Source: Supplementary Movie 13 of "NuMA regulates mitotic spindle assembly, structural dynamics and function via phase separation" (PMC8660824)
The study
The authors study NuMA, a large microtubule-associated protein of the mitotic spindle, in cultured human cells, and test what it does in spindle assembly and how other spindle proteins behave with and without it. Kif2A is a kinesin-13 that depolymerizes microtubules.

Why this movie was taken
It is the NuMA-depleted partner of a control movie. The cells are HCT116 NuMA-mACF, in which endogenous NuMA carries a degron and mClover, so it can be degraded with doxycycline and IAA. Here they were IAA-treated and transfected with RFP-Kif2A, and filmed around nuclear envelope breakdown. Panels, from the colours: top left, microtubules (SiR-tubulin, purple); top right, green channel, presumably NuMA-mClover; bottom left, RFP-Kif2A (red); bottom right, merge. DNA is not labelled. The caption says one image every 2 min; the printed clock runs from 0 to about 57 min over 19 frames, about 3 min per frame on average, so trust the clock. Scale bar 10 µm.

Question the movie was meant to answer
Where is Kif2A, relative to the microtubules, over time in a cell depleted of NuMA?

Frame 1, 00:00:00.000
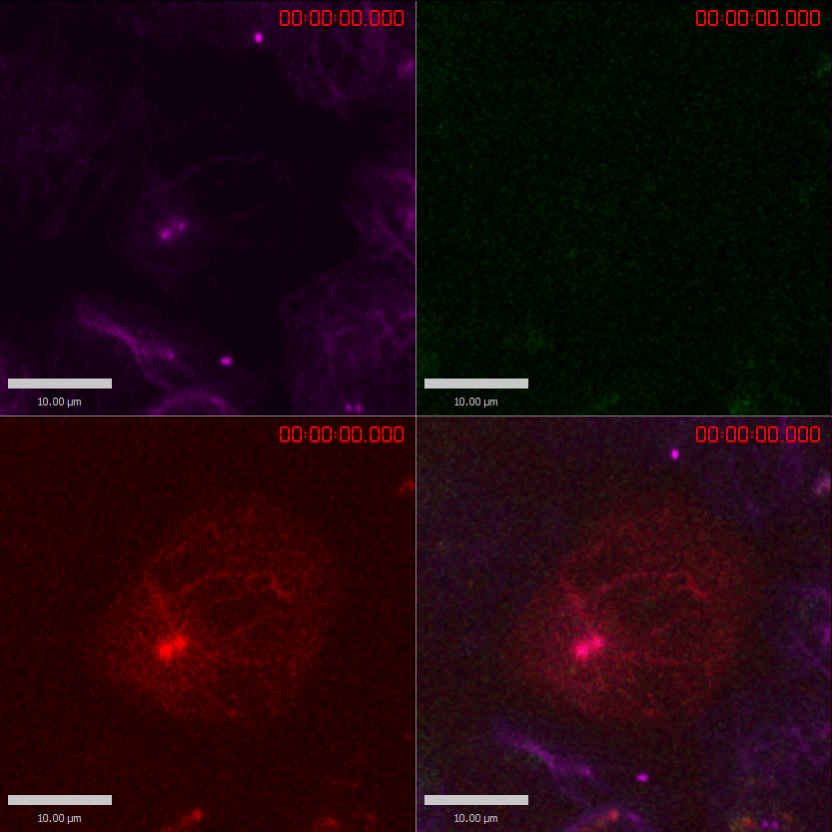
This is a human HCT116 cell about to build a mitotic spindle. Its two centrosomes nucleate microtubules, then separate to become spindle poles once the nuclear envelope breaks down. In other work, NuMA, stored in the interphase nucleus, is released at that point and carried with dynein to microtubule minus ends, where it helps gather them into focused poles. Kif2A strips tubulin from microtubule ends and, at poles, is thought to drive the minus-end loss that feeds poleward flux. The experiment asks whether Kif2A still finds the minus ends, and where those ends lie, when NuMA is gone.

Here NuMA-mClover is at background, with no nuclear pool even in the neighbours, consistent with effective degradation. The cell appears to be in late prophase or close to envelope breakdown: its centrosomes are a pair of tubulin foci only about 2 µm apart, and there is no spindle. Kif2A is concentrated on both, so its centrosomal recruitment at this stage does not need detectable NuMA. It also decorates a few long fibres, some curving around a dimmer area that is probably the nucleus. The cell's microtubules are sparser than its neighbours', perhaps from prophase disassembly of the interphase array, perhaps from extra Kif2A activity.

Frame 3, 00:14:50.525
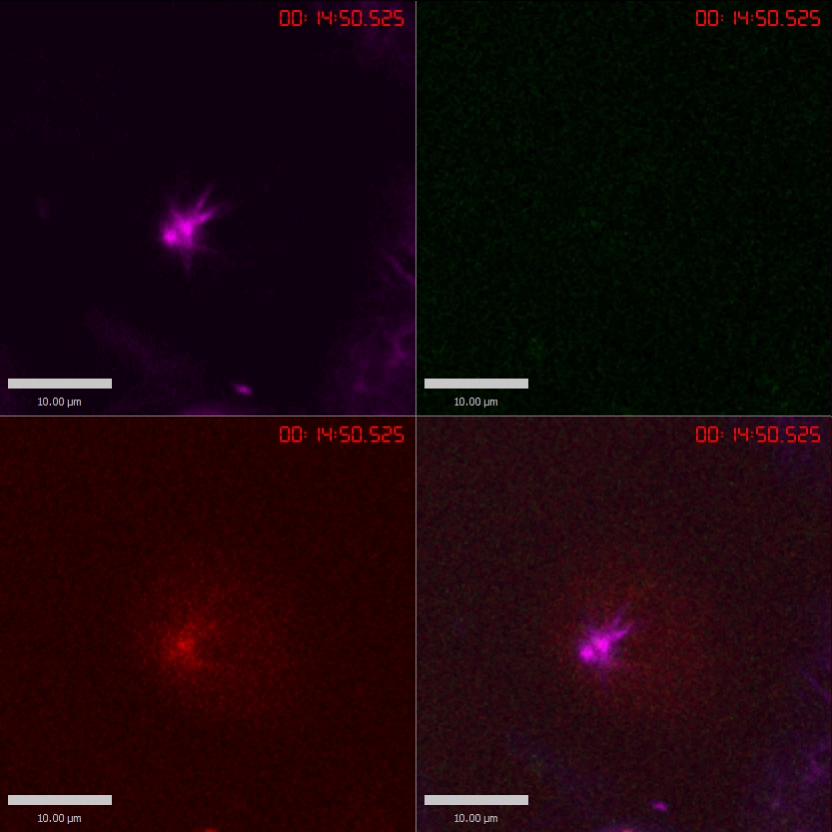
The cell has gone from a prophase array to early spindle assembly, most likely through envelope breakdown, which would fall in the roughly ten unsampled minutes after 4 min. At 4 min the centrosomes were still a close pair, with Kif2A on both and on long fibres. Now those fibres are gone and short, thick microtubule bundles fan out from the pair, longest toward the presumed former nuclear region. This fits the mitotic rise in centrosomal nucleation and microtubule turnover, and some bundles may already be engaging chromosomes, which are unlabelled. The tubulin foci remain only about 2 µm apart, so the array is closer to monopolar than bipolar; separation, normally driven by Eg5, has made little progress.

Kif2A keeps a focus on the inner tubulin mass and is fainter on the outer one. Its signal has fallen by about a third in the cytoplasm as well as at the inner focus, and the cell edge and neighbours are blurred, so most of the dimming is probably a focal shift or bleaching, not Kif2A leaving the centrosomes for the cytoplasm. The extra loss at the outer focus could be a real change or a difference in depth between the two centrosomes. NuMA remains undetectable.

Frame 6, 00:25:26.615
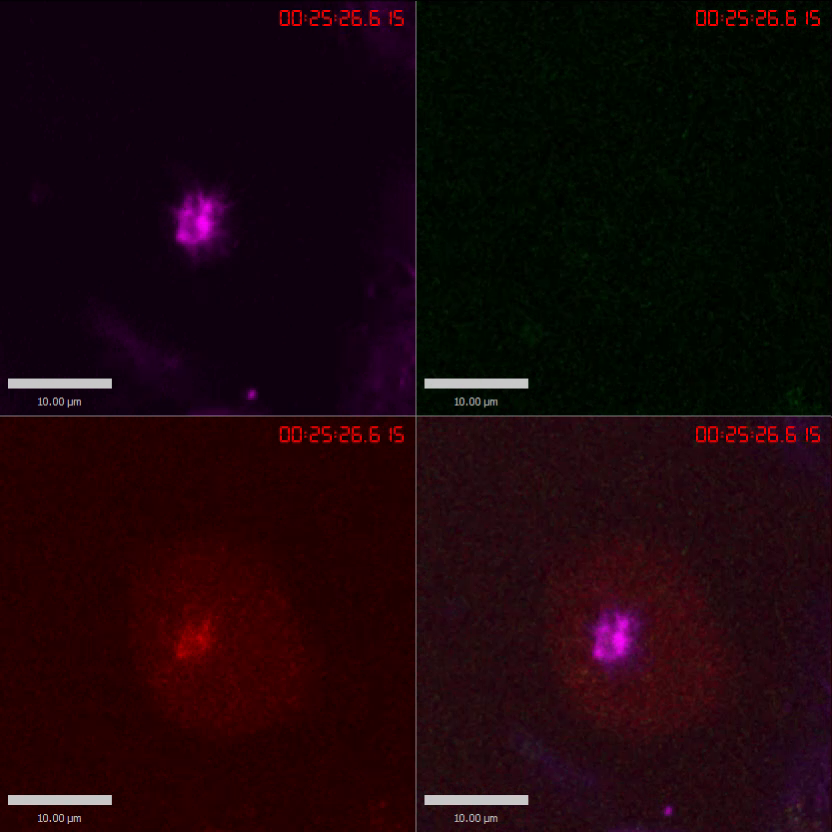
The cell has still not built a bipolar spindle. Its microtubules have instead gathered into a compact mass about 5 by 4 µm. The long bundle seen at 14 min thickened by 19 min, and by 23 min it had given way to several short bundles. These now form bright lumps around a dimmer interior. Two of the lumps, on opposite flanks, also hold the strongest Kif2A and are probably the centrosomes. They lay about 1.5 µm apart at 19 min and are about 2.2 µm apart at 23-25 min, so separation has begun but is slow. Probably poleward-directed forces and end depolymerization are compacting the array while little outward force acts on the pair, though a short spindle seen at an angle could look similar.

Kif2A has become clearer again, so bleaching cannot explain its earlier dimness; a focal shift probably contributed. At 19 min it marked both foci and ran along the bundles as a V. It now forms an uneven patch with a maximum at each focus and an arm along one bundle. Kif2A therefore still associates with the array while NuMA is undetectable. The signal between the foci may be Kif2A at minus ends dispersed through the array, but their positions are not marked. The diffuse cytoplasmic pool outlines a rounded cell, with the array off-centre.

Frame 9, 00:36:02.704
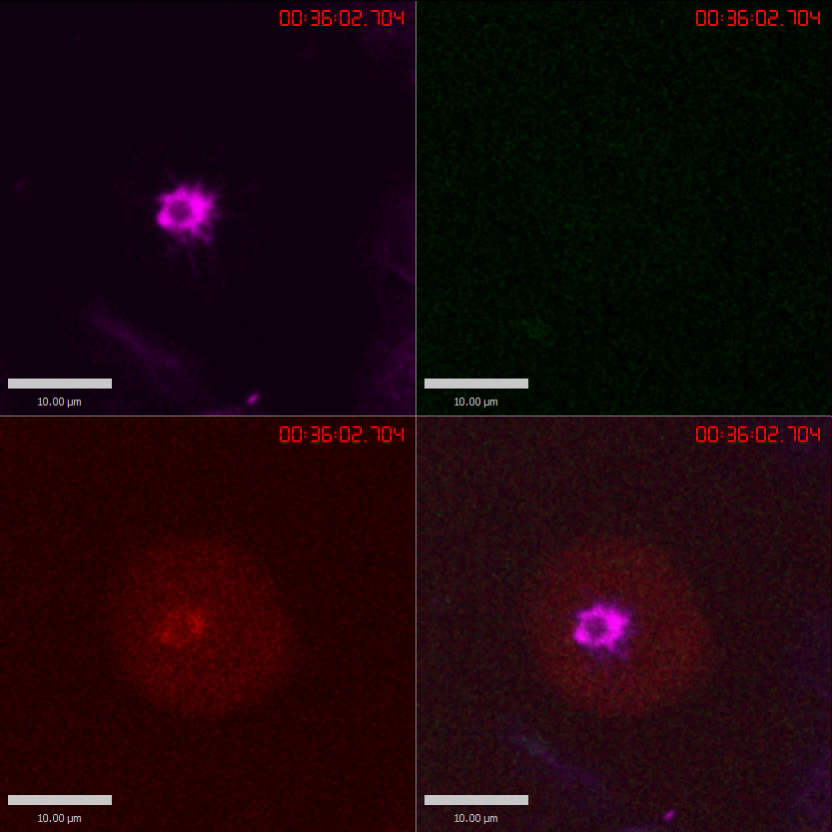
The cell has reorganized its compact array into a hollow rosette instead of a bipolar spindle. By 29 min short microtubule bundles radiated around a small dim interior, and by 36 min they form a ring about 5-6 µm across, its core clearly poorer in microtubules, with a few thin fibres reaching into the cytoplasm. If plus ends point outward, as in other radial arrays, minus ends would border the core without converging on one focus.

Kif2A supports that reading: its patch became ring-like around the core by 29 min and now forms a fainter, uneven ring in the rosette. Its two maxima stay on the two brightest tubulin sites and now face each other across the core, about 3.2 µm apart compared with 2.2 µm at 25 min. The probable centrosomes are thus still separating, slowly, on opposite sides of the ring, but the microtubules are not gathered onto them. Kif2A appears to mark both these sites and, more weakly, likely minus ends between them, without detectable NuMA. The cytoplasmic Kif2A signal has not dropped, so the weaker ring probably reflects spreading or turnover more than bleaching.

A bipolar spindle seen nearly end-on could also look hollow, and chromosomes are unlabelled. The cell is rounder, consistent with continued mitosis, with no sign of division.

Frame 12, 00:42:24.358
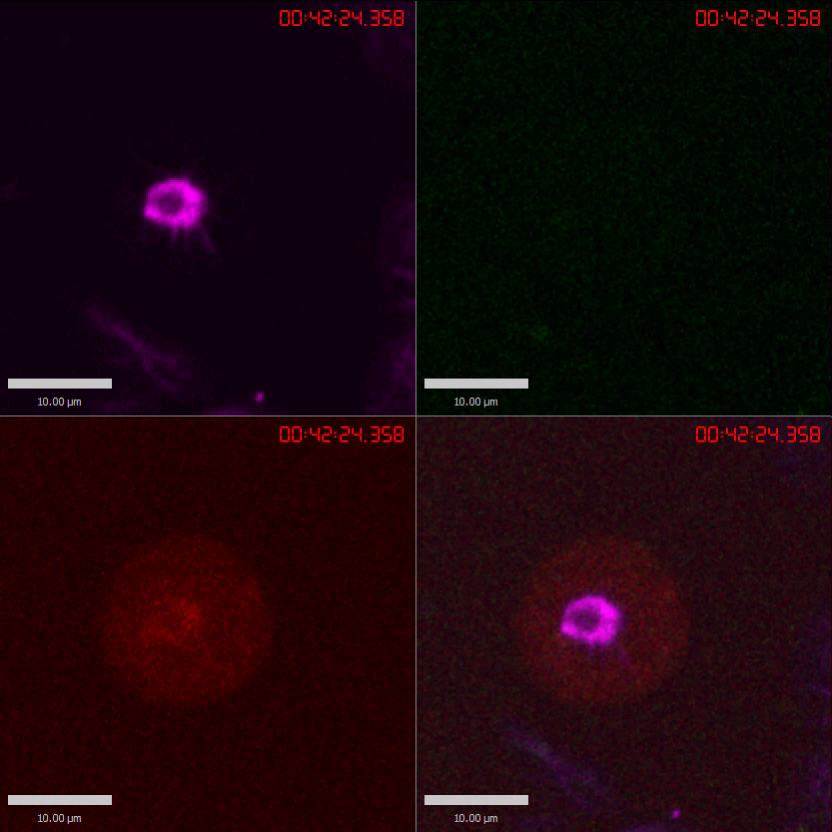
The cell remains in a rounded, mitosis-like state and keeps its microtubules in a hollow ring rather than resolving them into two focused poles. The ring holds at about 6 µm across while its microtubule-poor core widens and the spiky outer edge smooths by 42 min. Radial bundles have probably shortened or packed side by side, although neighbouring cells' microtubules look a little sharper, so a focal shift may contribute. Fibres still extend mainly toward the larger side of the cytoplasm, the longest at 40 min.

Kif2A stays on an uneven ring overlapping the array. At 38-40 min it has two maxima, the stronger on the side nearest the cell centre and the weaker on the opposite wall, about 3.5-3.7 µm apart. Each lies near a bright tubulin site, so these are probably the centrosomes still moving apart as the ring opens. By 42 min Kif2A is more diffuse and the second maximum is weak, though its tubulin site remains. The persistent ring is more than a passing state and fits minus ends lining the core without a factor to gather them, but an end-on spindle remains possible. The cell profile shrinks only slightly, from about 17 to 16 µm, consistent with further rounding or the same change in focus. NuMA remains undetectable.

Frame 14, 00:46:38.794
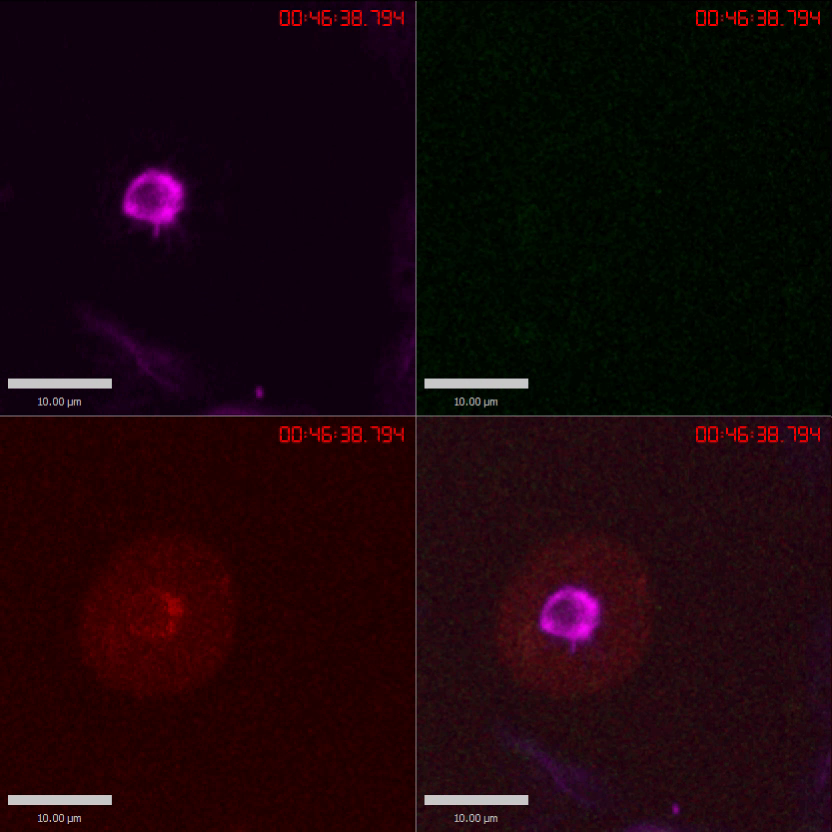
The cell still holds its microtubules in a single hollow ring about 6 µm across, at least half an hour after the presumed envelope breakdown, with no focused poles. The ring's wall thins in places and its core widens while keeping faint tubulin inside. Two bright tubulin sites persist on opposite sides of the wall, now about 4.5 µm apart, so the probable centrosomes keep separating as the ring opens. The longest outward fibre is lost by 44 min and only a short spike stays prominent by 46 min, so fibre turnover continues while the overall architecture holds.

Kif2A changes more: its bias toward one side sharpens into a patch on the inner part of the ring wall, while only a weak signal borders the rest of the core. The patch overlaps one of the two bright tubulin sites, which is probably a centrosome with its local minus ends; the opposite site keeps its tubulin but has little Kif2A now. Kif2A has therefore become unequal between the two sites, though a tilted array with one site out of focus could also look one-sided, and without a centrosome marker their identity is a guess. NuMA remains undetectable.

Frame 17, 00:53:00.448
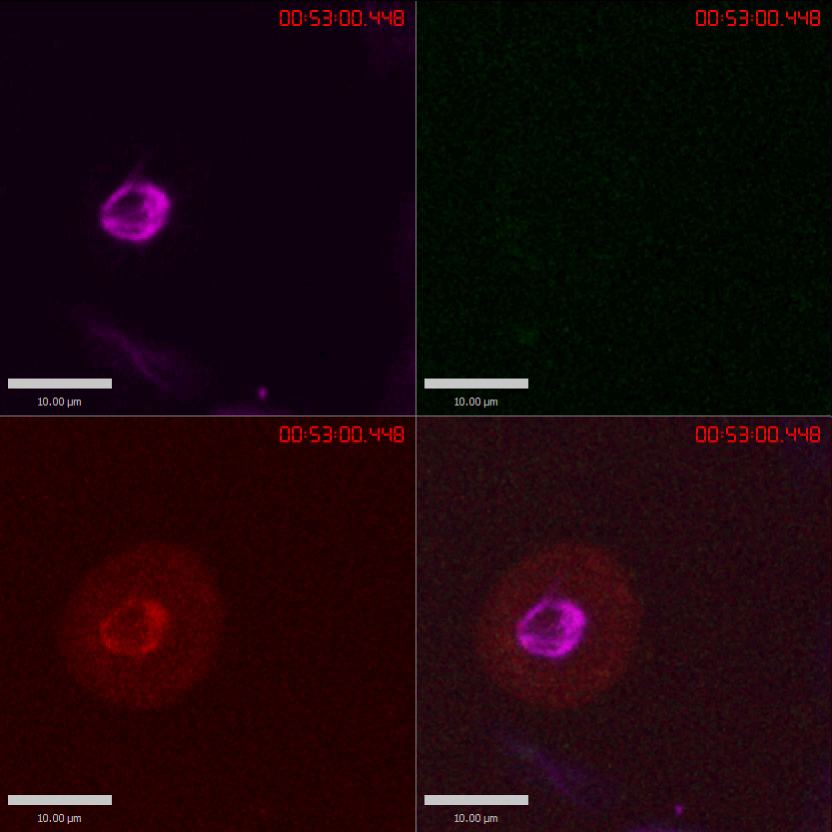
The cell again shows Kif2A around nearly the whole microtubule ring while still making no focused poles. The one-sided pattern seen at 46 min gives way to a complete but uneven ring by 48-50 min. By 53 min Kif2A stands out clearly from the cytoplasmic pool, strongest at the former patch, with a second maximum on the opposite side and a third between them on the thicker part of the wall. The weak second site at 46 min was therefore temporary or partly out of view. The outer two maxima are now about 5.4 µm apart, so the probable centrosomes have continued to part.

The array lengthens along the line between them into an oval about 7 µm long, its core opens, and curved bundles now run along the wall. This could be slow, incomplete bipolarization, with the fibres bowed between two sites instead of focused on them; the third maximum argues against a simple two-pole spindle. The outward spike shrinks away as faint fibres appear on the opposite side, so turnover continues. Kif2A peaks at or just inside the tubulin wall, as before. This fits minus ends scattered through a cage-like array, but transfected Kif2A binding along microtubules could look the same, and a focal change may sharpen the ring. NuMA remains undetectable.

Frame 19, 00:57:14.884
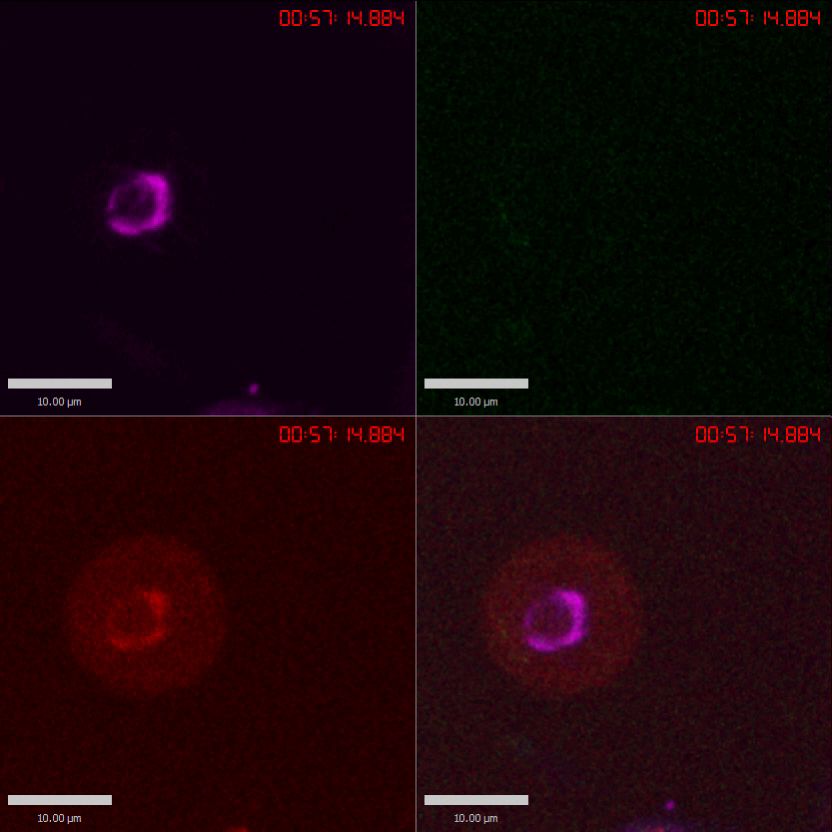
The cell ends the movie still mitosis-like, with one hollow microtubule array about 5 by 7 µm and no focused poles, roughly 45 minutes or more after presumed envelope breakdown. The complete ring of 53-55 min becomes a thick crescent by 57 min, its opposite wall thin and patchy. Bundles there may have depolymerized or slid toward the thicker side, but a neighbour's fibres fade too, so a focal shift probably contributes. The outward spike is lost while faint fibres persist elsewhere.

Kif2A largely follows the crescent. It is strongest at one end, on the same side as before, with another maximum at the other end about 5.5 µm away and a third between them. The two end sites are probably the centrosomes, which began less than 2 µm apart; the third could be another cluster of minus ends.

NuMA remains undetectable on the array. Kif2A thus goes from two close centrosomal foci to two widely spaced maxima on an uneven ring, showing association without detectable NuMA but not focused poles. Minus-end binding remains an inference, and this movie alone cannot attribute the failure to NuMA loss rather than transfected Kif2A.

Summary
After nuclear envelope breakdown, a cell normally separates its centrosomes and gathers microtubule minus ends into two poles. In other work, NuMA and dynein do this gathering (PMC5706958), while Kif2A removes tubulin from minus ends (PMC10450741). Here NuMA-mClover stays at background, consistent with degradation. At 0 min the two centrosomes lie less than 2 µm apart, with Kif2A on both and on long cytoplasmic fibres. By 14 min, probably after envelope breakdown, short bundles fan from the still-close pair. By 25 min the microtubules form a compact mass about 5 µm long, with a Kif2A patch that peaks at two sites. The mass opens into a hollow rosette by 29-36 min, which becomes a smoother ring by 42-46 min and a larger oval, about 7 µm long, by 53 min. The two Kif2A-rich sites, probably the centrosomes, move slowly apart on opposite sides of the ring, from about 2 µm (25 min) to 5.5 µm (57 min). The cell stays rounded and never focuses its microtubules at them.

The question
Partly. Without detectable NuMA, Kif2A marks two close centrosomal foci (0 min), then two maxima within a patch (25 min), then an uneven ring with maxima facing each other (29-40 min). It becomes mainly one-sided at 44-46 min, when the opposite site keeps its tubulin. It then covers most of the wall with two or three maxima (48-57 min). It therefore still associates with microtubules and probably centrosomes, but does not resolve into two compact poles. Whether the rest of the ring is Kif2A on scattered minus ends is my inference, because neither minus ends nor centrosomes are marked. Some of the dimming, especially at 14 and 42 min, may be focal. In the paired control (Supplementary Movie 12), a cell also expressing RFP-Kif2A passes through a compact array too, but by about 27-32 min Kif2A and NuMA sit together at two poles 6.5-8 µm apart. Transfected Kif2A thus does not by itself prevent a bipolar spindle, but one cell of each kind, with expression not matched, cannot assign the failure to NuMA loss. Most NuMA-depleted HeLa cells in one siRNA study still formed bipolar, often immature spindles (PMC2686716), so this cell may be a severe or delayed case.

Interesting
First, the array goes from compact mass to hollow ring and stays so for over 20 min. Minus ends may line the core, or microtubules may cage chromosomes. The hollow shape is fairly certain, but a tilted or end-on spindle is possible; z-stacks, a DNA label and EB3 comets would distinguish these.

Second, the two Kif2A-rich sites separate at only about 0.1 µm per minute after 23 min, while the ring opens between them. Centrosomes may be pushed apart by slow Eg5-driven sliding without pole focusing, or may ride on an expanding ring. I am fairly sure of two sites to 40 min, less sure later, when a third maximum appears. A centrin marker, plus a minus-end marker such as γ-tubulin, would test this; in HeLa cells, NuMA depletion can detach centrosomes from the spindle (PMC2686716).

Third, the array is about 2 µm off-centre at 25 min but nearly central by 46 min, as the cell rounds and shifts about 7 µm. Rounding may recentre the cell around it, or NuMA-independent forces may act. The centring is fairly clear, the cause a guess. Blocking rounding or dynein, with a membrane marker, would separate them.

